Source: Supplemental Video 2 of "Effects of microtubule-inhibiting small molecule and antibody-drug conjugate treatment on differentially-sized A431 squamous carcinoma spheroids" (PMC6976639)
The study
The authors plate human A431 squamous carcinoma cells at different starting numbers in round-bottom ultra-low attachment 96-well plates, follow them by live imaging as a 3D culture model, and then test microtubule-inhibiting drugs on the cultures.

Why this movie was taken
It appears to belong to the basic description of the culture after plating, before any drug is tested; no treatment is stated for it. Cells were spun down (300 × g, 10 min) after plating. They stably express the nuclear red fluorescent protein mKate2 (red), shown over a grey transmitted-light (phase contrast) image. Single panel, one field of one well, Incucyte Zoom. The number of cells plated in this well is not given. The printed clock runs from day 0, 0:00 to day 7, 21:00, about one frame per hour. Scale bar 300 µm; field 1.70 × 1.27 mm.

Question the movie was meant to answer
How do the plated cells arrange themselves over time on a low-adhesion surface, and how do the shape and size of the cell mass change, if at all?

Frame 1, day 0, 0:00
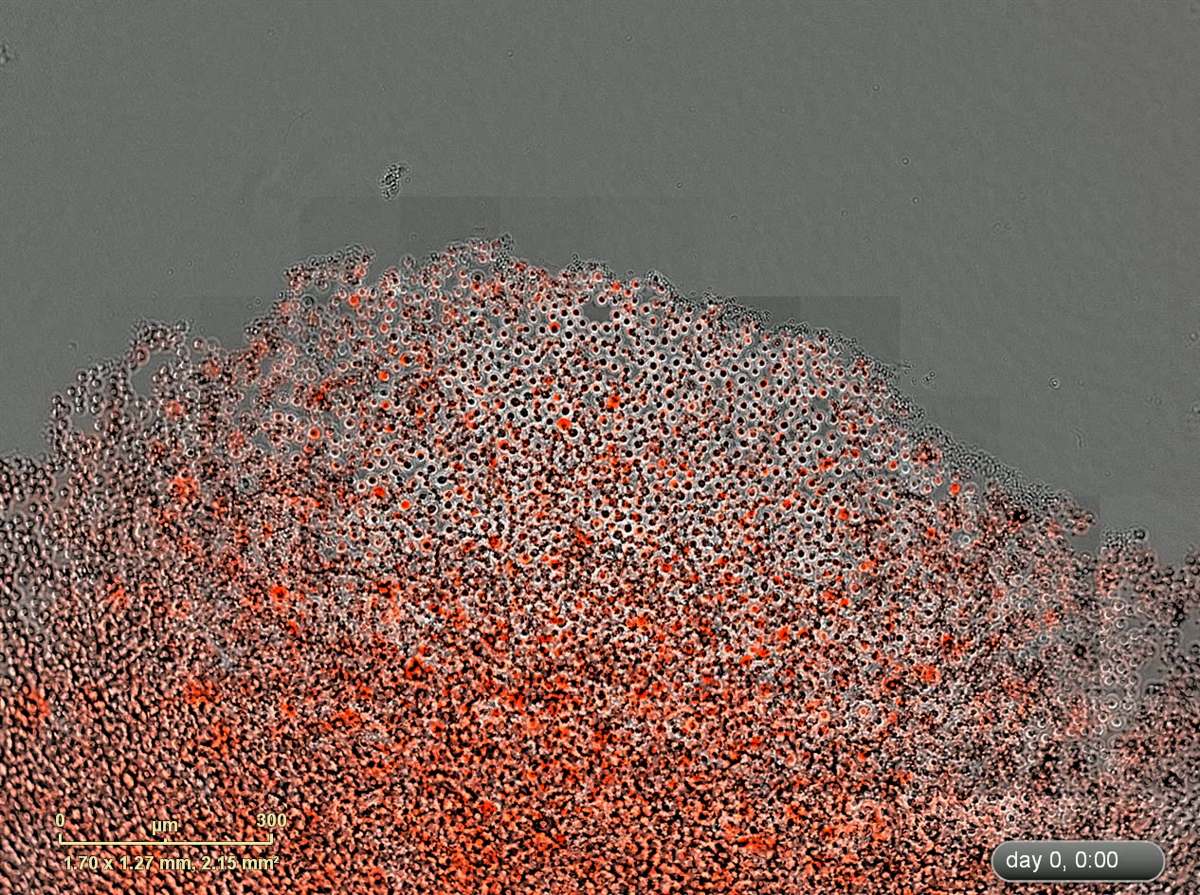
A431 cells come from a human squamous carcinoma, an epithelial tumour that keeps E-cadherin junctions and carries very high levels of EGF receptor. Each cell here bears mKate2 in its nucleus, so the signal marks where cells with intact, expressing nuclei lie. The ultra-low attachment surface gives integrins little to grip, so cells can hold firmly only to one another. In other carcinoma cultures, suspended cells first stick loosely, then strengthen cadherin contacts, and actomyosin tension pulls the aggregate into a compact, rounded spheroid. Once that forms, proliferation, death and limited diffusion of oxygen and nutrients set its size. The movie asks whether and how this population follows that course.

For now the cells have been gathered by the spin and the curved well floor, not by their own adhesion. Most are still round, separate and unspread. Near the ragged margin they lie in a sparse sheet with gaps between individuals; deeper in, they pile up, and overlapping nuclei probably account for much of the stronger mKate2 signal there. Brightness also varies from cell to cell, likely reflecting expression level and focus. Small, unlabelled particles along the margin may be dead cells or fragments. The deposit runs beyond the field, so its full size cannot be judged.

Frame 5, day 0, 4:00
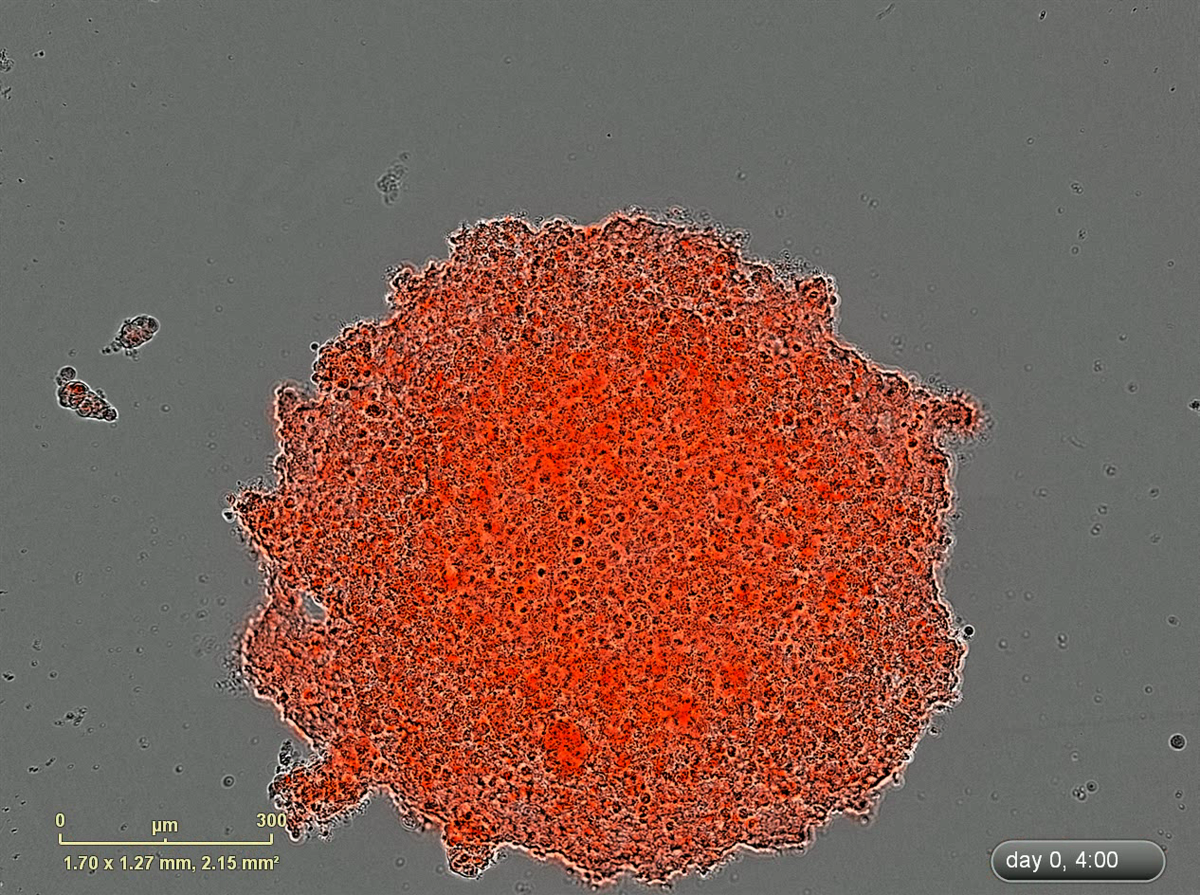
The A431 cells have changed from a loose deposit into one cohesive aggregate within four hours. Neighbours first drew into strings and clusters, opening gaps in the marginal sheet; these then merged and nearly all the gaps closed, while the outline pulled in to a rough disc about 1 mm across that now fits in view. Gaps opening before the mass closed up suggest cells pulling on one another, probably through new E-cadherin contacts and actomyosin tension. A strand that broke away has rounded into two small clumps, showing that cells can compact locally too. Gravity on the curved floor probably helps, since one edge barely moved while the others came inward, as if the mass also slid.

Four hours is too short for growth to explain this. The stronger, more even mKate2 signal most likely reflects nuclei crowded and stacked in depth. Individual cells are harder to tell apart, but knobs and stubs remain at the edge, so rounding is incomplete.

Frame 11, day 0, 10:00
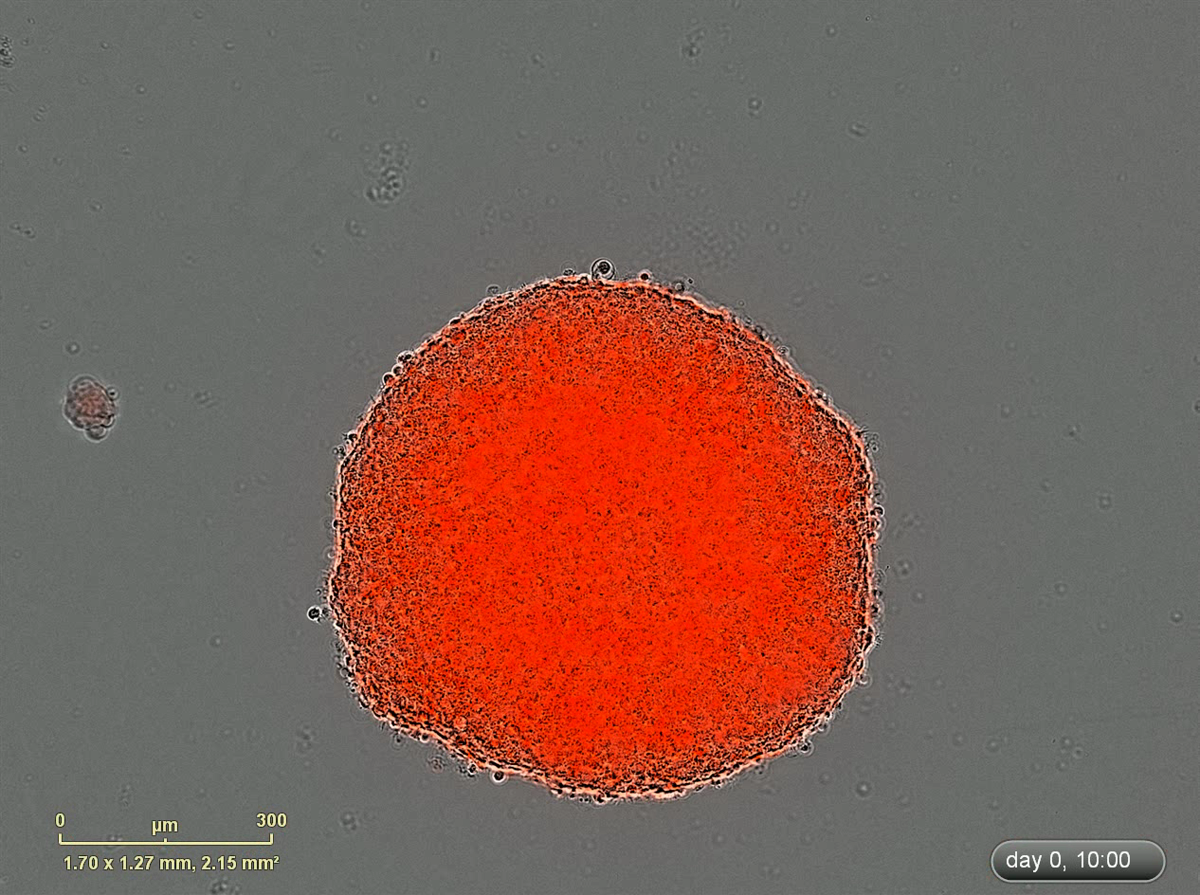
The A431 aggregate is compacting into a spheroid, tightening from about 1 mm to 0.77 mm across and losing roughly 40% of its projected area. Its edges now move inward by similar amounts on all sides, which favours tension within the tissue over the sliding suspected earlier. Most of the shrinkage comes in the first three hours and then slows, as expected if contraction meets growing resistance from packed cells.

The marginal knobs are drawn in until the rim is nearly smooth, though still slightly angular, with a few round cells clinging loosely outside. Cells probably maximise contact with neighbours through cadherin junctions while cortical actomyosin tightens the free surface. The two satellite clumps apparently fused and rounded too, so small groups behave similarly.

mKate2 has become stronger and more uniform centrally, consistent with deeper stacking and squeezed-out gaps; the display looks near saturation, so it cannot count cells. Height is unseen, so smaller area need not mean equal volume loss.

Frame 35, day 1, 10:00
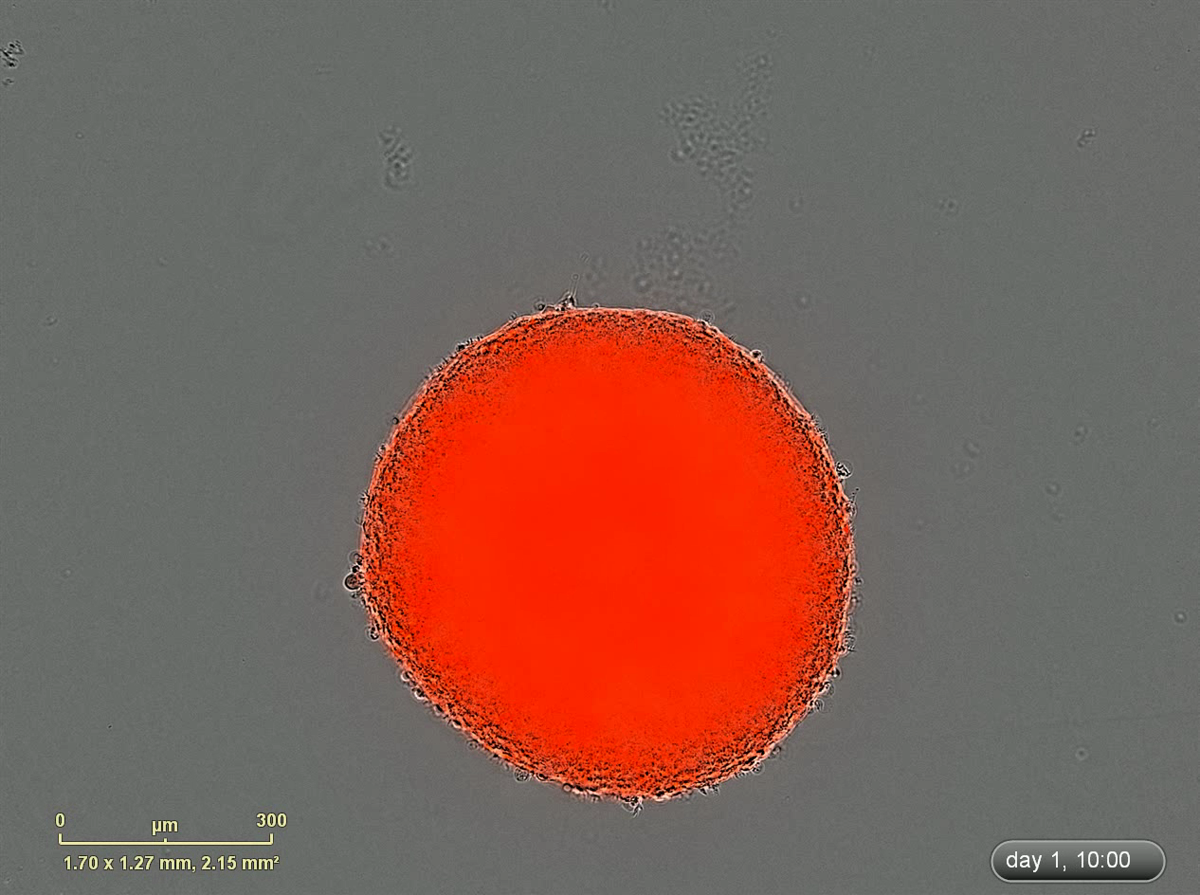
The A431 spheroid finishes its main compaction and then holds its size. Its diameter falls from about 0.77 to 0.70 mm, with roughly 15% less projected area. Nearly all of that loss comes before about 18 h, and the outline then barely changes. The remaining corners smooth into an almost circular rim, as expected when cell-cell adhesion and surface actomyosin tension act like an effective surface tension. The plateau probably reflects packed cells resisting further contraction, though division could also be offsetting continued tightening.

The mKate2 signal becomes uniform from the centre outward, leaving speckle only in a peripheral band, where the tissue is presumably thinner. This fits a thickening, denser centre, perhaps with added reporter, but with the display saturated it cannot show whether core cells are dividing or dying.

A few round cells stay loosely attached outside. The satellite clump, still separate and rounded at day 1, 1:00, is gone an hour later, although the nearby floor and the spheroid have not moved and no new bulge marks the rim. Nothing therefore shows it fusing; it was probably swept out of view, since it had little to hold it to the floor.

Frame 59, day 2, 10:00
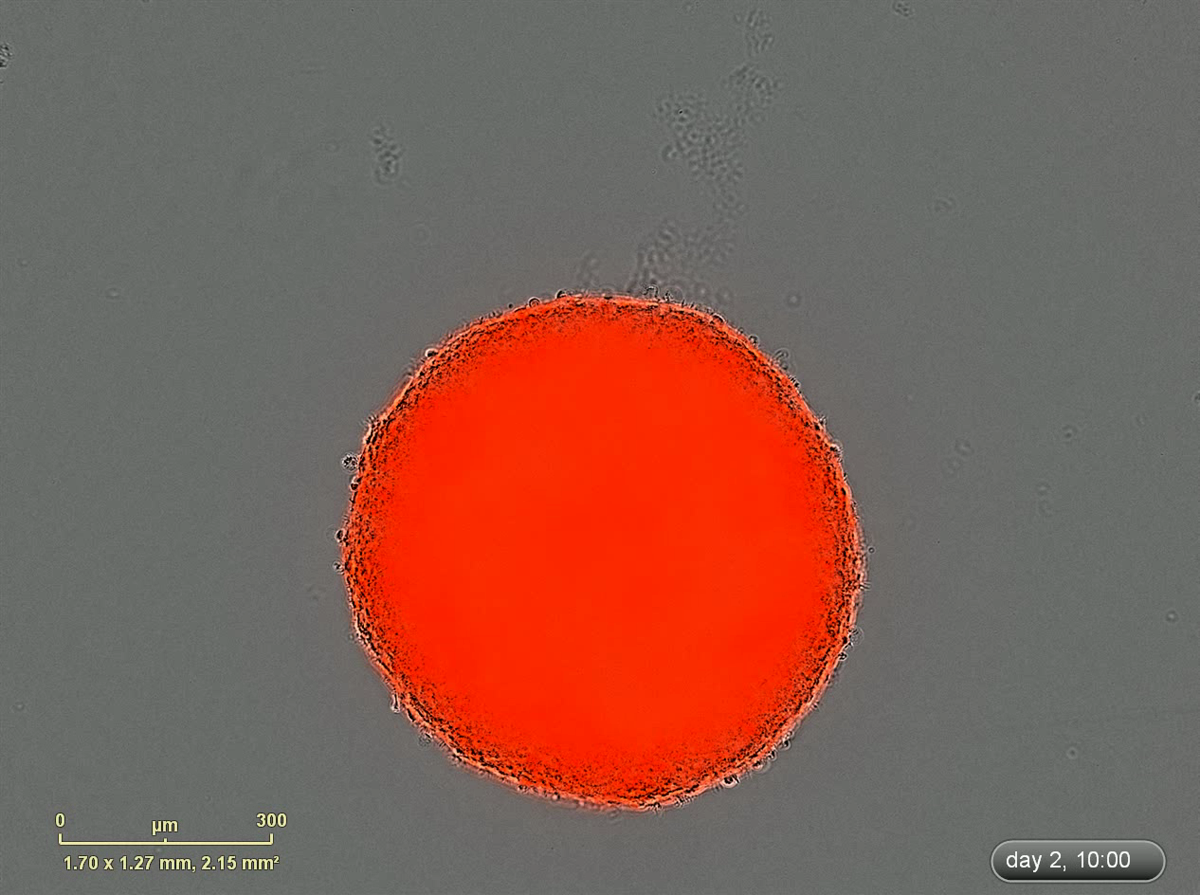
The A431 spheroid has switched from shrinking to slow growth. Its diameter rises gradually from about 0.70 to 0.73 mm, adding roughly 10% to its projected area, while the outline stays nearly circular. Division outpacing cell loss is the likeliest cause, since no sizeable group of cells joins from outside and the scattered particles nearby remain there. This lends some support to the earlier idea that division was already offsetting tightening during the plateau. Swelling or flattening under gravity could also widen the outline, and no mitoses can be resolved.

If height grew in proportion, volume rose only about 15%, far below a doubling. Probably only some cells are cycling, or death and continued packing offset part of the gain. In other spheroids this large, limited oxygen and nutrients restrict division mainly to outer layers. The speckled rim narrows slightly as uniform mKate2 signal extends outward, consistent with thicker margins, but saturation still hides the core's condition.

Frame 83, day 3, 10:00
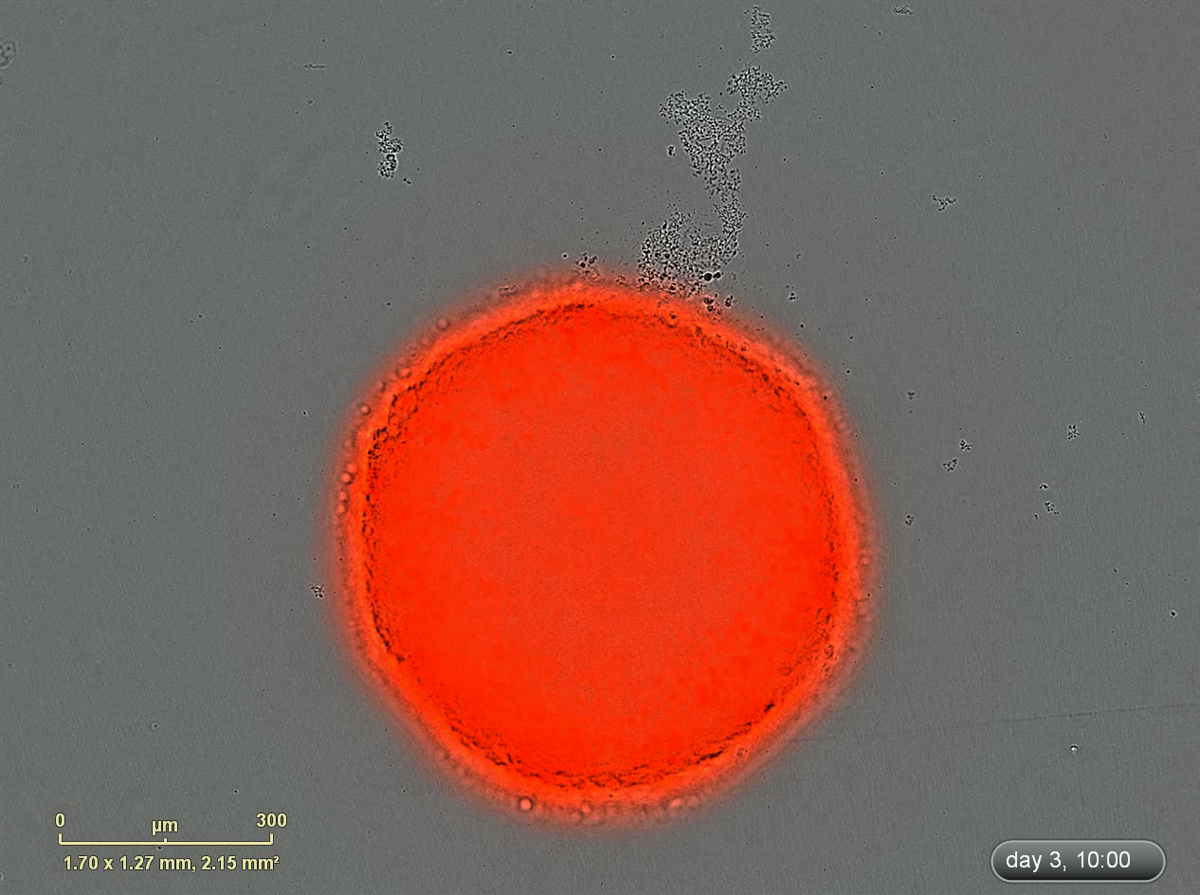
The A431 spheroid keeps growing while its centre begins to lose reporter. With its rim sharp, its diameter rises from about 0.73 to 0.76 mm by day 3, 7:00, somewhat less than the previous day's gain. Division probably still exceeds loss, with crowding, limited supply or cell death restraining it. The slight corners of its outline drift about 20° around from day 2, 12:00, suggesting that the loosely held body slowly turns. The broad halo at day 3, 10:00 is defocus, not swelling or shedding.

That focal shift reveals three-dimensional form: material on the well floor turns sharp while the spheroid's rim blurs, so its widest part sits above the floor, as expected for a rounded body rather than a flat sheet. The particle trail lacks mKate2, looks too fine for intact cells and stays put, so it is probably debris left during compaction.

mKate2 falls slightly below the outer band centrally from about day 2, 20:00 to day 3, 3:00, while the rim is still sharp, so defocus at 10:00 exaggerates but does not create the paling. Core death is possible, as is poor oxygen supply, which slows fluorophore maturation; denser tissue could also absorb light.

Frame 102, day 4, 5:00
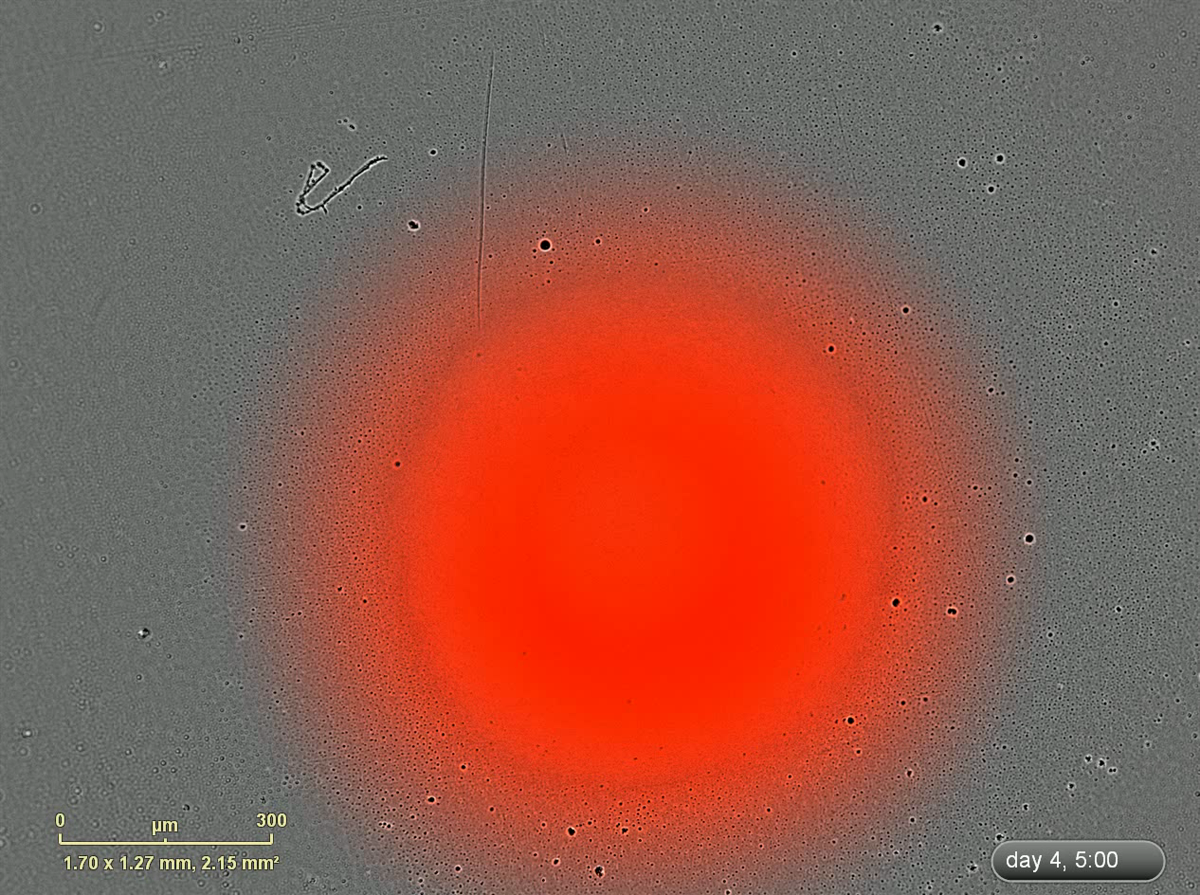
The A431 spheroid turns as one body while it widens more slowly. Between about day 3, 16:00 and day 4, 0:00 its outline and the uneven pattern of its mKate2 shell rotate together by roughly 27°, a few degrees each hour, while debris on the floor keeps its orientation. Shared movement of surface and interior favours a cohesive body turning about its vertical axis over cells rearranging within it. Weak hold on the surface permits this; tugging by surface cells or gentle flow in the medium could drive it, and the movie cannot tell which.

With the rim sharp, its diameter creeps from about 0.76 to 0.775 mm, so division probably still slightly exceeds loss, unless the body is flattening. The wide glow at day 4, 5:00 is extreme defocus, with the focal plane probably on the plate surface, and not cells dispersing.

The paling of the centre deepens steadily against a steady outer band in sharp images from day 3, 13:00 to day 4, 4:00, which makes focus an insufficient explanation. Inner cells may be dying, or making or maturing less fluorophore, for want of oxygen and nutrients; light absorption in a thicker centre remains possible. Small round bodies still stud the rim.

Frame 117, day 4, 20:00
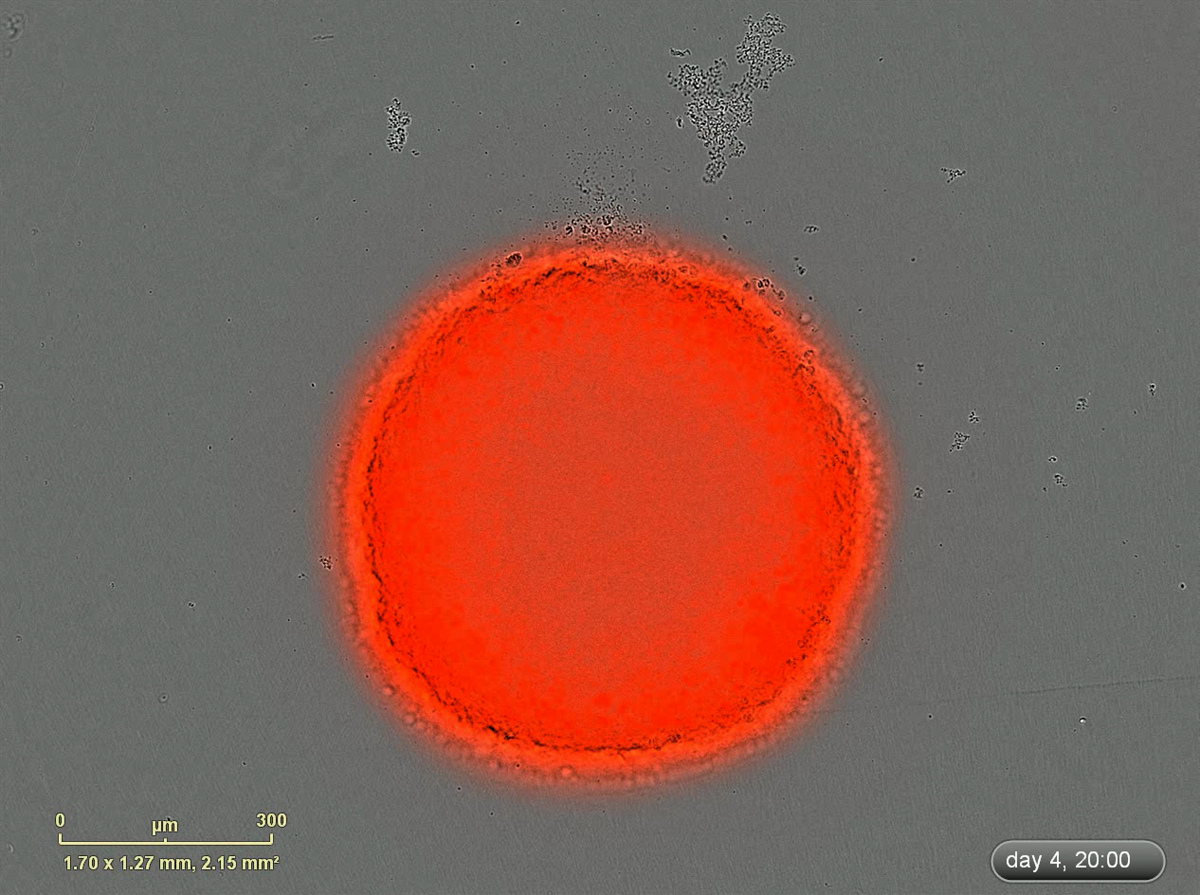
The A431 spheroid widens only marginally while its interior loses mKate2 signal relative to its outer shell. With the rim sharp between day 4, 6:00 and 18:00, it goes from about 0.775 to 0.78 mm across and stays nearly circular. Division probably exceeds loss by a little, though height is still unseen.

A pale core roughly 0.4 mm wide becomes more distinct between 8:00 and 18:00, inside a bright outer band some 150-200 µm deep. The core stays pale whether focus lies at the rim or, as at 20:00, nearer the floor, so focus alone cannot explain it. Absorption is also less convincing: a thicker centre should level off in brightness, not fall below its surroundings. The band's depth is similar to the oxygen- and nutrient-supplied layer in other spheroids, so inner cells are probably starved, making or maturing less reporter, or dying. In A431 spheroids grown by others, 33% of cells were quiescent at 0.46 mm across and 40% at 0.9 mm [PMC2002214], so many inner cells here may be arrested rather than dead. No marker distinguishes these.

Granular debris beside the rim lacks mKate2 and shows no clear build-up.

